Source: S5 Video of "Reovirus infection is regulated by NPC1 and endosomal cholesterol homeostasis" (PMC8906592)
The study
The authors ask whether NPC1, an endosomal-lysosomal membrane protein that transports cholesterol, has a role in infection by mammalian reovirus, a nonenveloped virus. They compare wild-type human brain microvascular endothelial cells (HBMECs), NPC1 knockout cells and knockout cells given NPC1 back.

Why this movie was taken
It is the tracking version of a live film of an NPC1 knockout cell (S2 Video). Alexa 647-labelled virions were bound at 4°C for 45 min to synchronise infection, the inoculum was removed, and images were taken about every 25 s from 0 to 36 min. Spots were tracked with Icy software. The raw fluorescence is not shown. The green outline is the cell contour, used as the region of interest. Track colour gives time, from yellow (0) through green, blue and purple to red (36 min), about 7.5 min per colour. The full set of tracks seems to be drawn in both first and last frames. The small circles are not explained; they are probably the spots detected at the current time. Single panel; scale bar 10 µm.

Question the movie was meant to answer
How do virus particles move, and where are they over time, in a cell lacking NPC1?

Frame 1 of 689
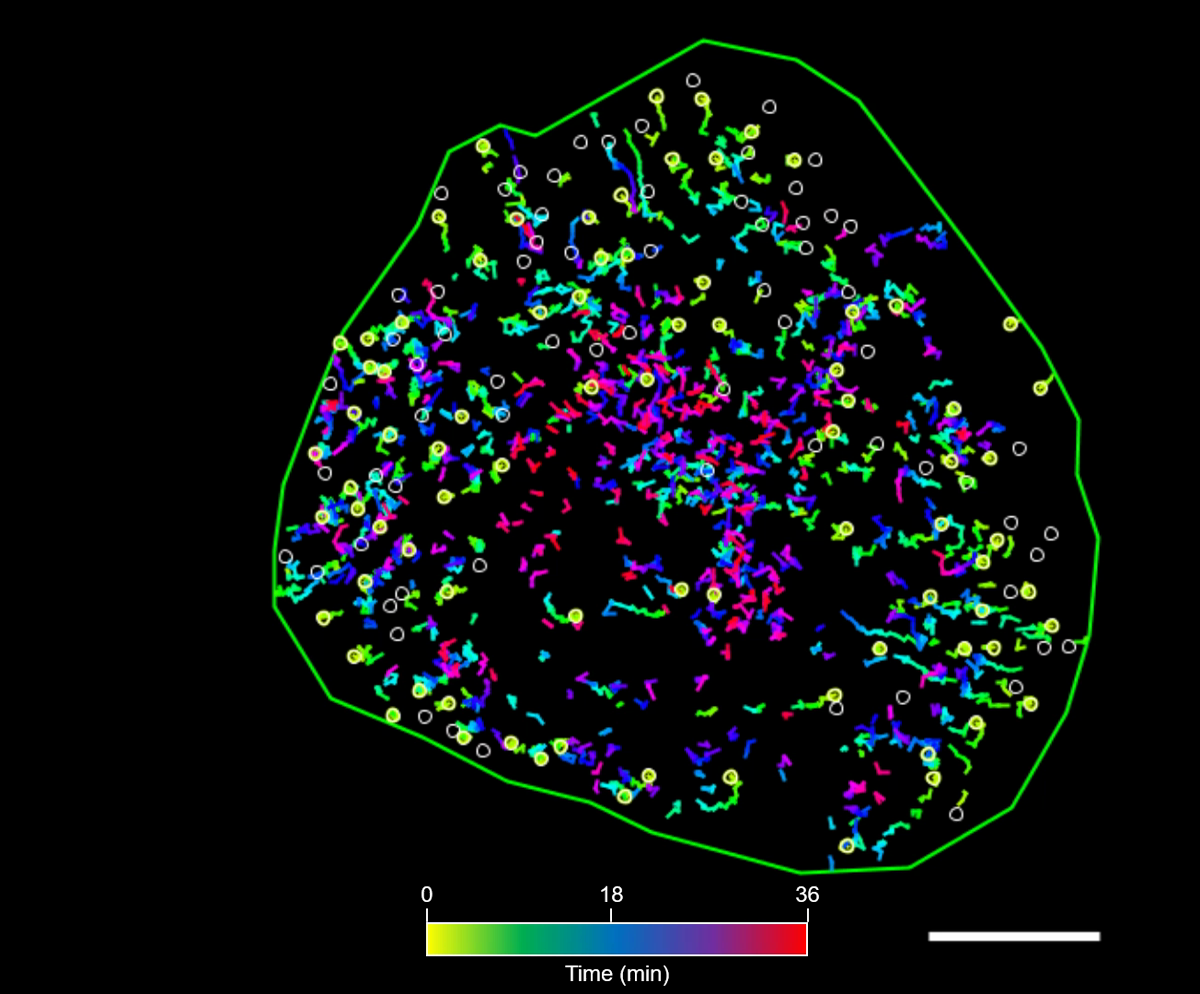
The system is an endothelial cell taking in reovirus. In earlier work, virions bind surface receptors such as JAM-A, enter by endocytosis and ride endosomes inward, often along microtubules. In late compartments, cathepsins strip the outer capsid so that the core can cross the membrane into the cytosol. NPC1 normally exports cholesterol from those compartments; without it, cholesterol accumulates there, which could impair transport, uncoating or core escape. The movie tests the first of these by following where virions travel in a knockout cell.

At time zero, the virions should still be mostly on the plasma membrane, because binding in the cold permits attachment but largely blocks endocytosis. The circles, probably the current particles, fit this: they lie mainly over the outer cytoplasm, with few near the cell centre, although tracks alone cannot separate bound from internalised virus.

The full set of tracks also previews what follows. Early segments lie mostly toward the periphery, and some run inward from the edge, as expected of motor-driven endosomes. Late segments are short and concentrated centrally, probably in perinuclear endosomes. Virus-containing compartments therefore seem able to move inward without NPC1, but tracks cannot show whether cores escape, and there is no wild-type cell here to compare speed or efficiency.

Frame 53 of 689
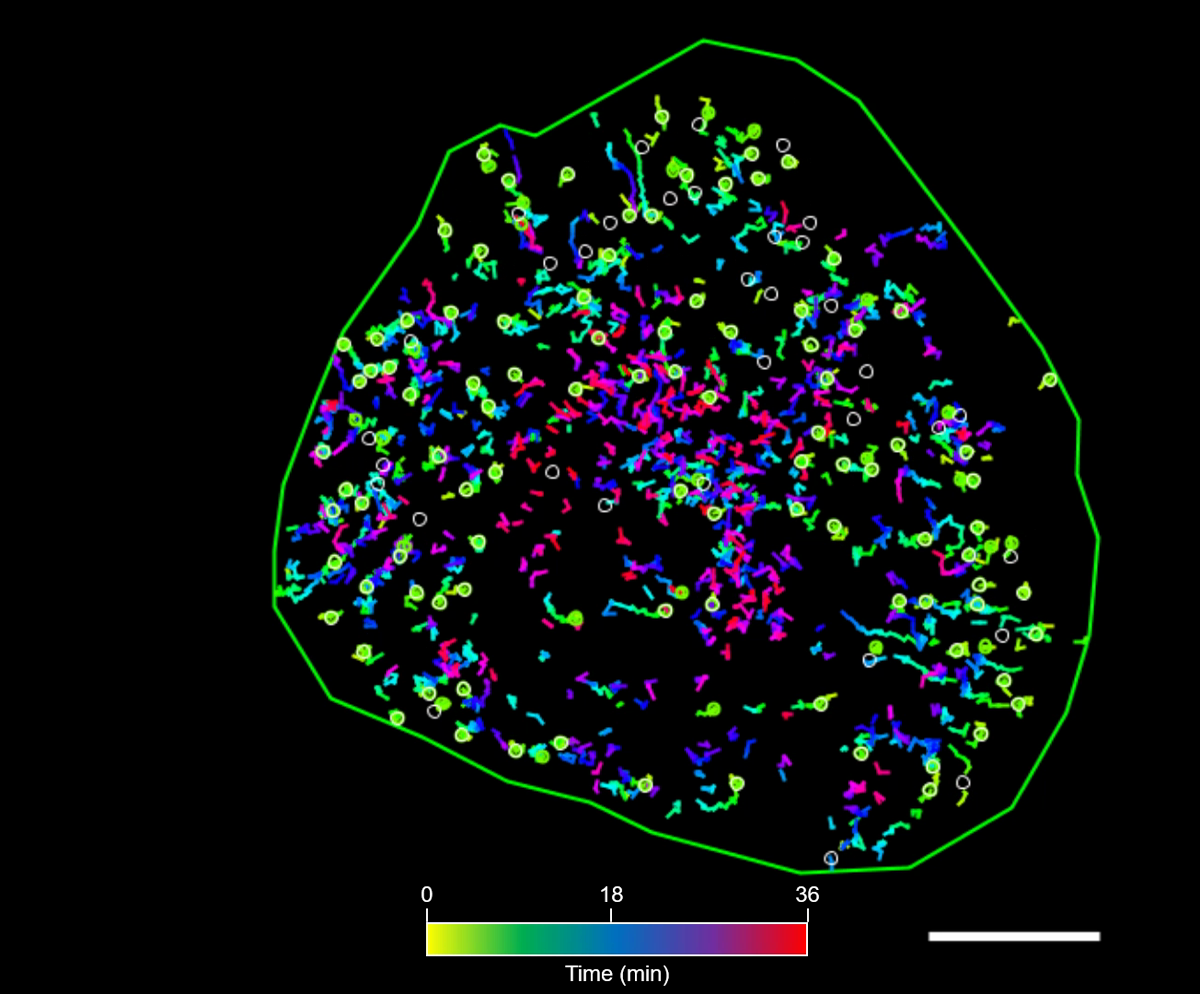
The virions are beginning to leave the outermost rim of the cell, but slowly: over about 1.9 min by the source film's clock, most tracked particles shift by only around 1 µm or less, and only a few by 2–3 µm. Those near the top and right margins mostly step inward, while one on the right edge stays there. Kinesin and dynein move endosomes at roughly 1 µm per second in other cells, so sustained microtubule transport probably has not begun for most particles. Surface diffusion, inward actin flow or short moves of new endocytic vesicles, as the cell recovers from the cold, would fit better; sampling every 23 s could hide brief runs.

Several particles now lie near the centre where there were few before. Brightfield of the same cell places the nucleus just beside them, so they are probably early arrivals or virions bound near its border. Circles advancing along the early segments support reading them as current detections. Many peripheral circles without tracks have vanished, which could reflect detachment, focus loss or failed linking as well as uptake, so this is not a measure of entry.

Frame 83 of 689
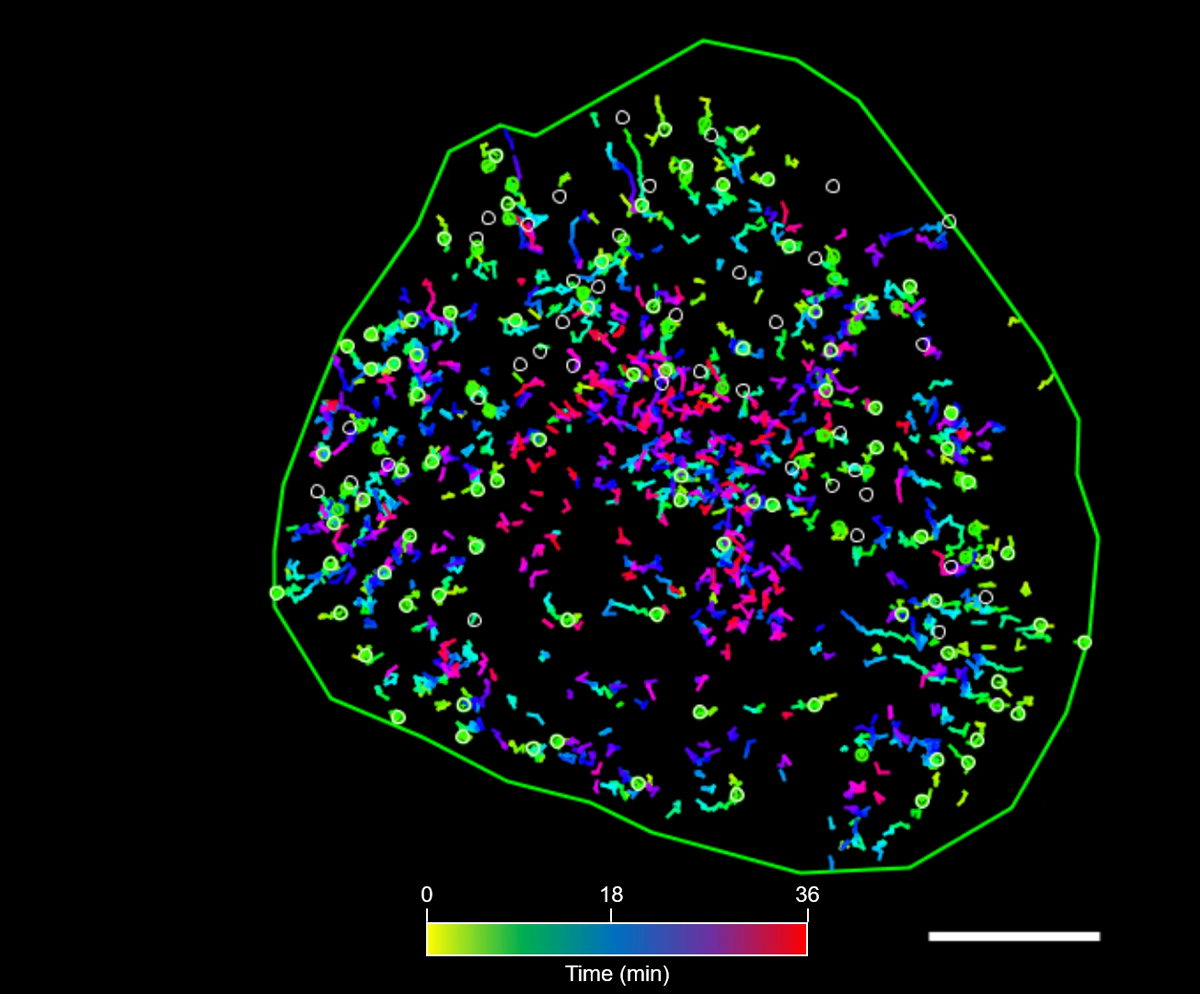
Most virions are still confined near where they bound, so the cell has not yet begun wholesale transport of its virus load. Over about 1.2 min, most particles that can be followed jitter or drift by less than 1 µm, and directions are mixed: one near the top margin steps inward, while others shift sideways or slightly outward. This suits receptor-bound virions diffusing on the membrane, or new endocytic vesicles held in cortical actin before dynein draws them inward. Tracks alone cannot tell these apart.

The rim is not simply emptying. The right-edge particle that had stayed put is no longer detected, while new tracked particles appear on the left and right edges. With the inoculum removed, these are more likely residual virions landing or coming into focus than newly exported ones.

The few central particles have not clearly increased, so perinuclear accumulation has not started. This early lag cannot be blamed on NPC1 loss, since warming wild-type cells could show it too.

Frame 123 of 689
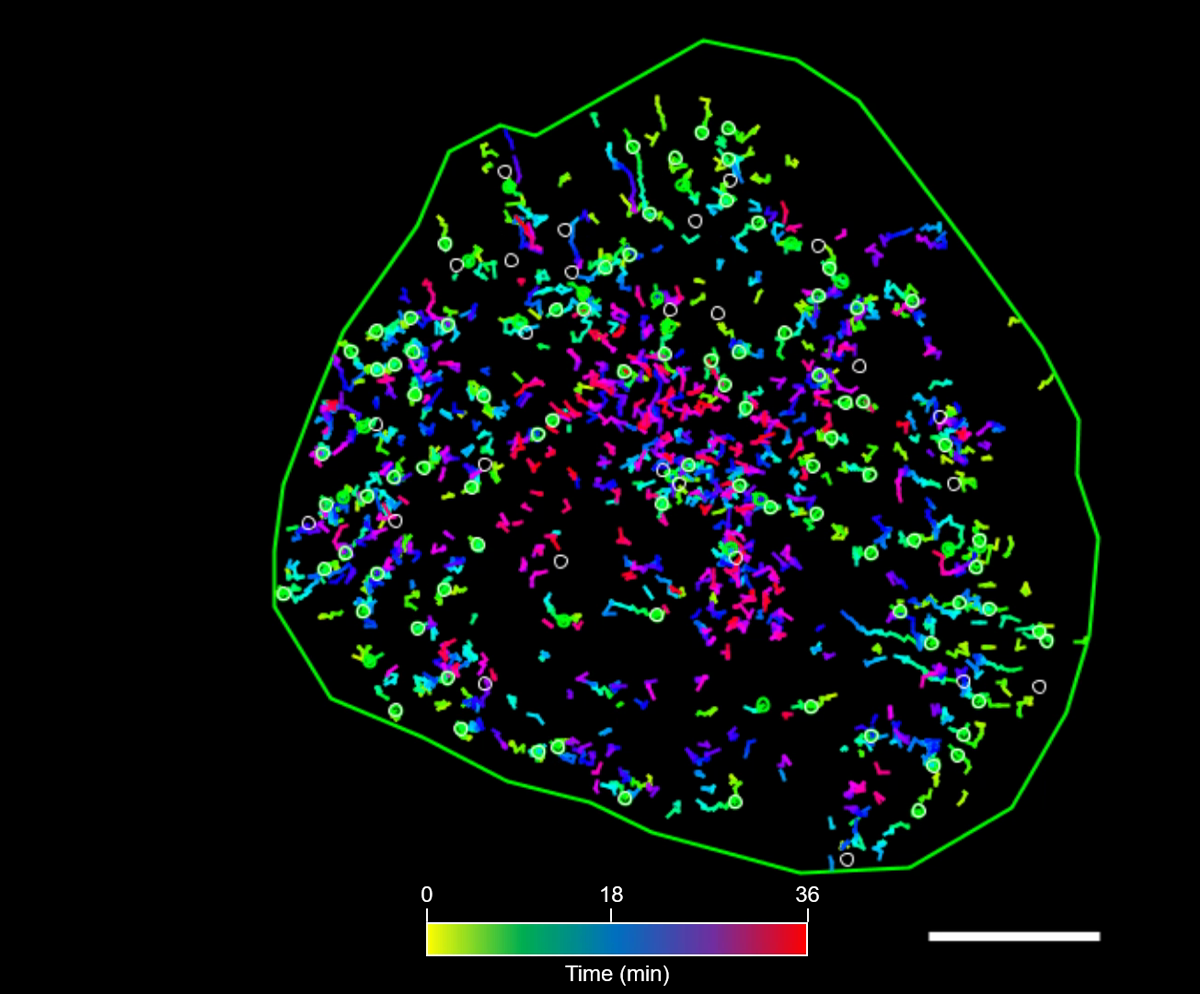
A few virions at the edge now shift inward, but the cell is still not moving its virus load as a whole. The right-edge particle probably accounts for the clearest move: it held position for the first minute, was then detected unlinked a little further in, and ends about 2 µm inside the outline, though that gap makes its identity uncertain. Near the top, another particle has started down a long inward path, covering 1–2 µm in 1.5 min. Neighbours along the lower right margin also step inward by 0.5–1 µm.

These net speeds, around 0.01–0.02 µm per second, remain far below uninterrupted dynein transport. Retrograde actin flow carrying bound virions, or newly formed endosomes making brief microtubule runs between pauses, would fit better.

Elsewhere particles jitter in place, and one near the lower margin drifts outward. Tracked central particles have not clearly increased, yet the raw fluorescence of the same cell begins to brighten beside the nucleus, so perinuclear gathering is probably just starting there without showing in the tracks. Inward movement can therefore begin without NPC1, but whether its pace is normal needs the wild-type cell.

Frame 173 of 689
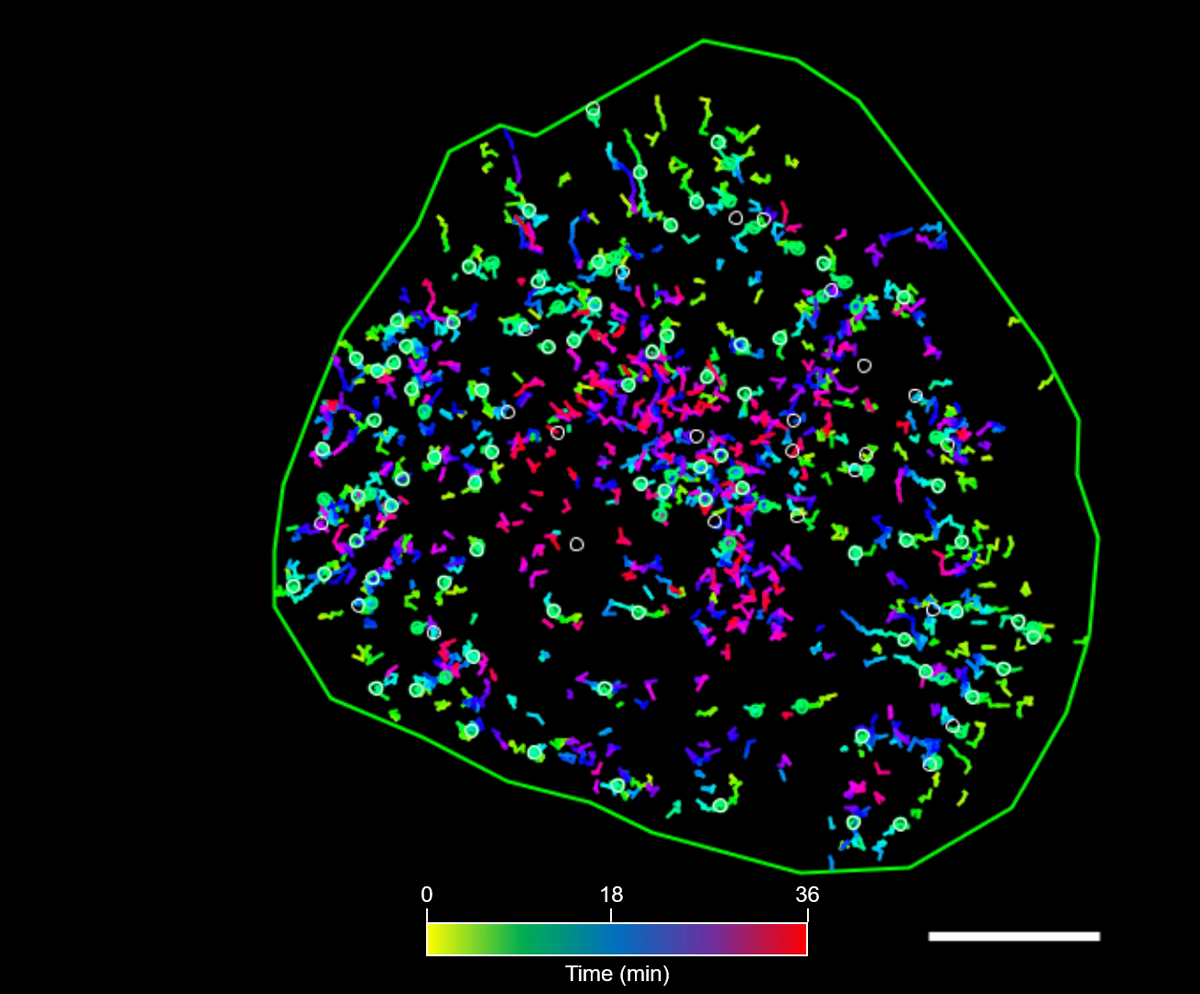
The cell is now carrying a large share of virus toward its nucleus in clumps, which the tracks miss. In the raw film of this cell, two bright virus-rich clumps at the upper right join and travel about 5 µm inward in 2 min, roughly 0.04 µm per second, yet no linked path follows them; only scattered, mostly unlinked detections mark the route. They could be virions swept together on the surface or endosomes that have met and are being pulled by dynein.

Single virions move more slowly. Near the top margin, one continues about 1.5 µm along its long inward path, one to its left moves 2–2.5 µm toward the centre, and two near the lower right edge advance 1–1.5 µm. These tracks keep their direction, which free diffusion on the membrane would rarely produce, but average only 0.01–0.02 µm per second. Actin-coupled drift or endosomes pulled intermittently by dynein could both do this.

Particles along the lower margin slip sideways instead, and a new one persists right at the upper edge, probably a late-binding virion or one entering focus.

Tracked particles near the centre have risen modestly. Few visible paths connect them to the periphery, but an unlinked clump on its way in shows that arrival can go unrecorded. Without NPC1, directed movement persists; uncoating remains untested here.

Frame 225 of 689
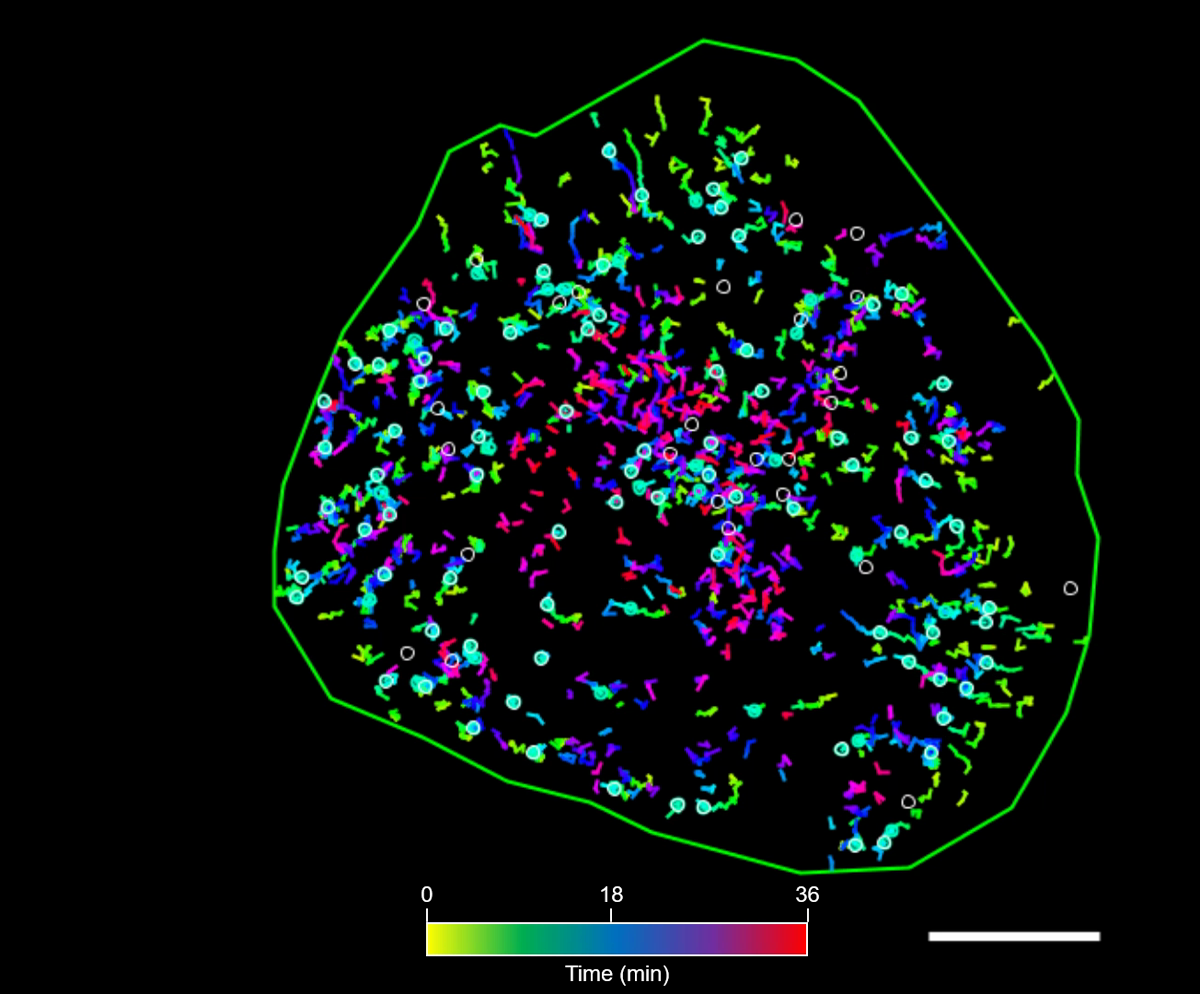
The cell is now drawing virions in from its edge on several sides, still at a crawl and not as a whole. The virion at the upper margin, stationary when last noted, ends about 2.5 µm further in at the head of a long inward path, if the unlinked detection between is the same particle. Its neighbour advances over 1 µm, and on the lower right several shift 1–2 µm inward, leaving that rim sparser. Over 1.9 min these average 0.01–0.02 µm per second. The upper-margin virion's pause followed by inward travel fits endocytosis and then capture by dynein, but a membrane-bound virion joining retrograde actin flow would look similar.

Two virions near the lower margin instead drift outward about 1 µm, so transport is not uniformly inward.

Perinuclear accumulation is already under way: detections just below the densest late tracks number about nine, against about one at time zero, and in the raw film the region beside the nucleus now holds about a quarter of the cell's virus-channel signal, up from about a sixth. The upper part of that late cluster still holds few particles. The bright clump that came in from the upper right accounts for part of this. Normal pace without NPC1 cannot be judged here.

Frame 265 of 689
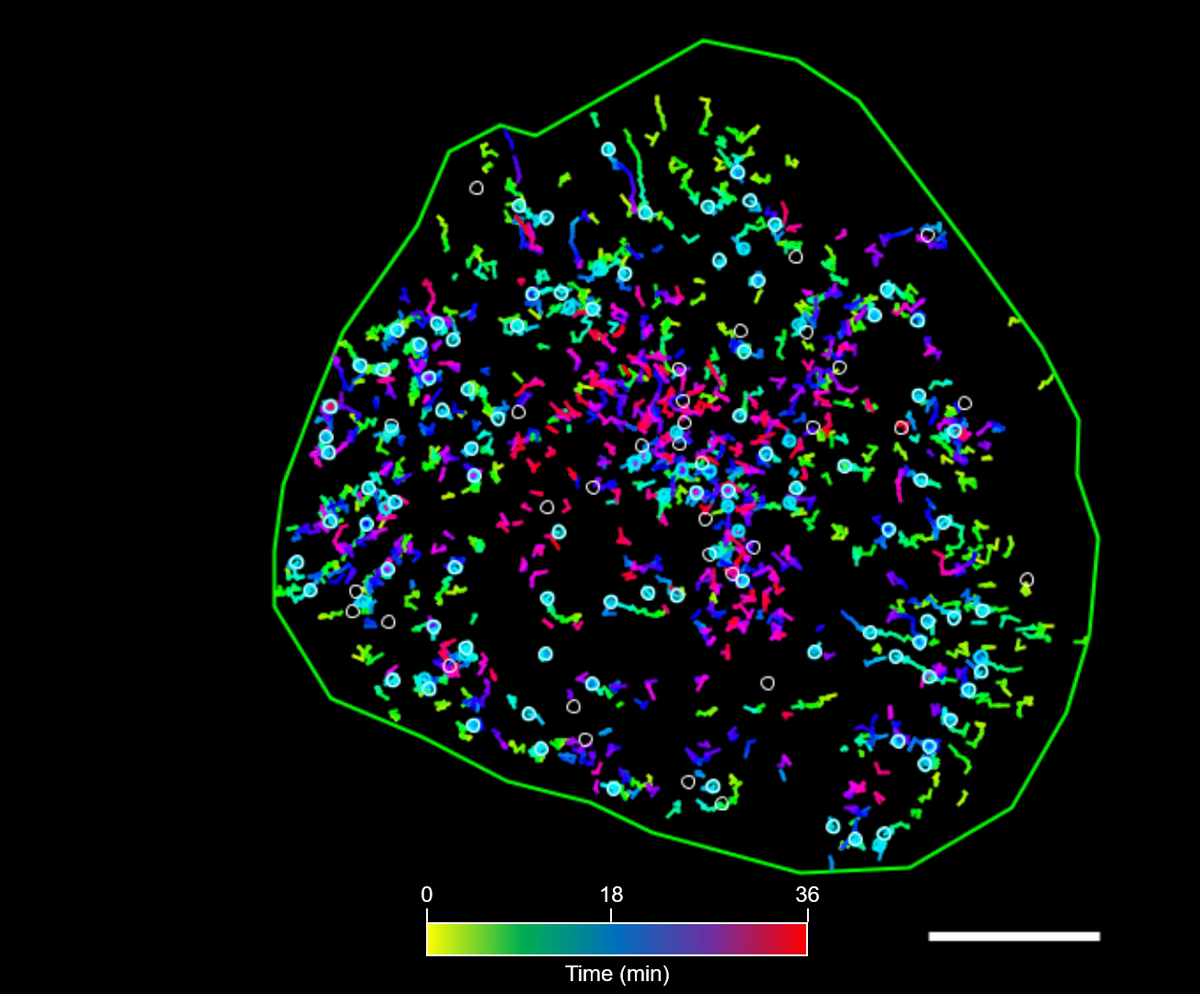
The cell is drawing virions in from its right side at a steady crawl, and the pace narrows the mechanism. One virion at the right edge, detected throughout but apparently never linked into a track, advances about 2.6 µm in 1.5 min in similar steps. That steady 0.03 µm per second is close to the roughly 2 µm per minute at which surface-bound papillomavirus rides retrograde actin flow on HeLa cells [PMC2518865], and unlike stop-and-go dynein runs, so this virion is probably still membrane-bound or only just internalised. Because the drawn outline is fixed, slow withdrawal of the cell's own margin could carry it too. Several lower-right neighbours also shift inward by 0.5–1 µm.

Near the top, one virion keeps its earlier pace, adding about 1 µm along its long path at 0.01 µm per second, while another close by stays put, so capture for inward movement differs between particles.

A few more virions, some unlinked, are detected in the lower extension of the late cluster beside the nucleus, while counts in the rest of it do not rise. Uncircled filled spots probably mark tracks bridging missed detections, so circle-based central counts may be low.

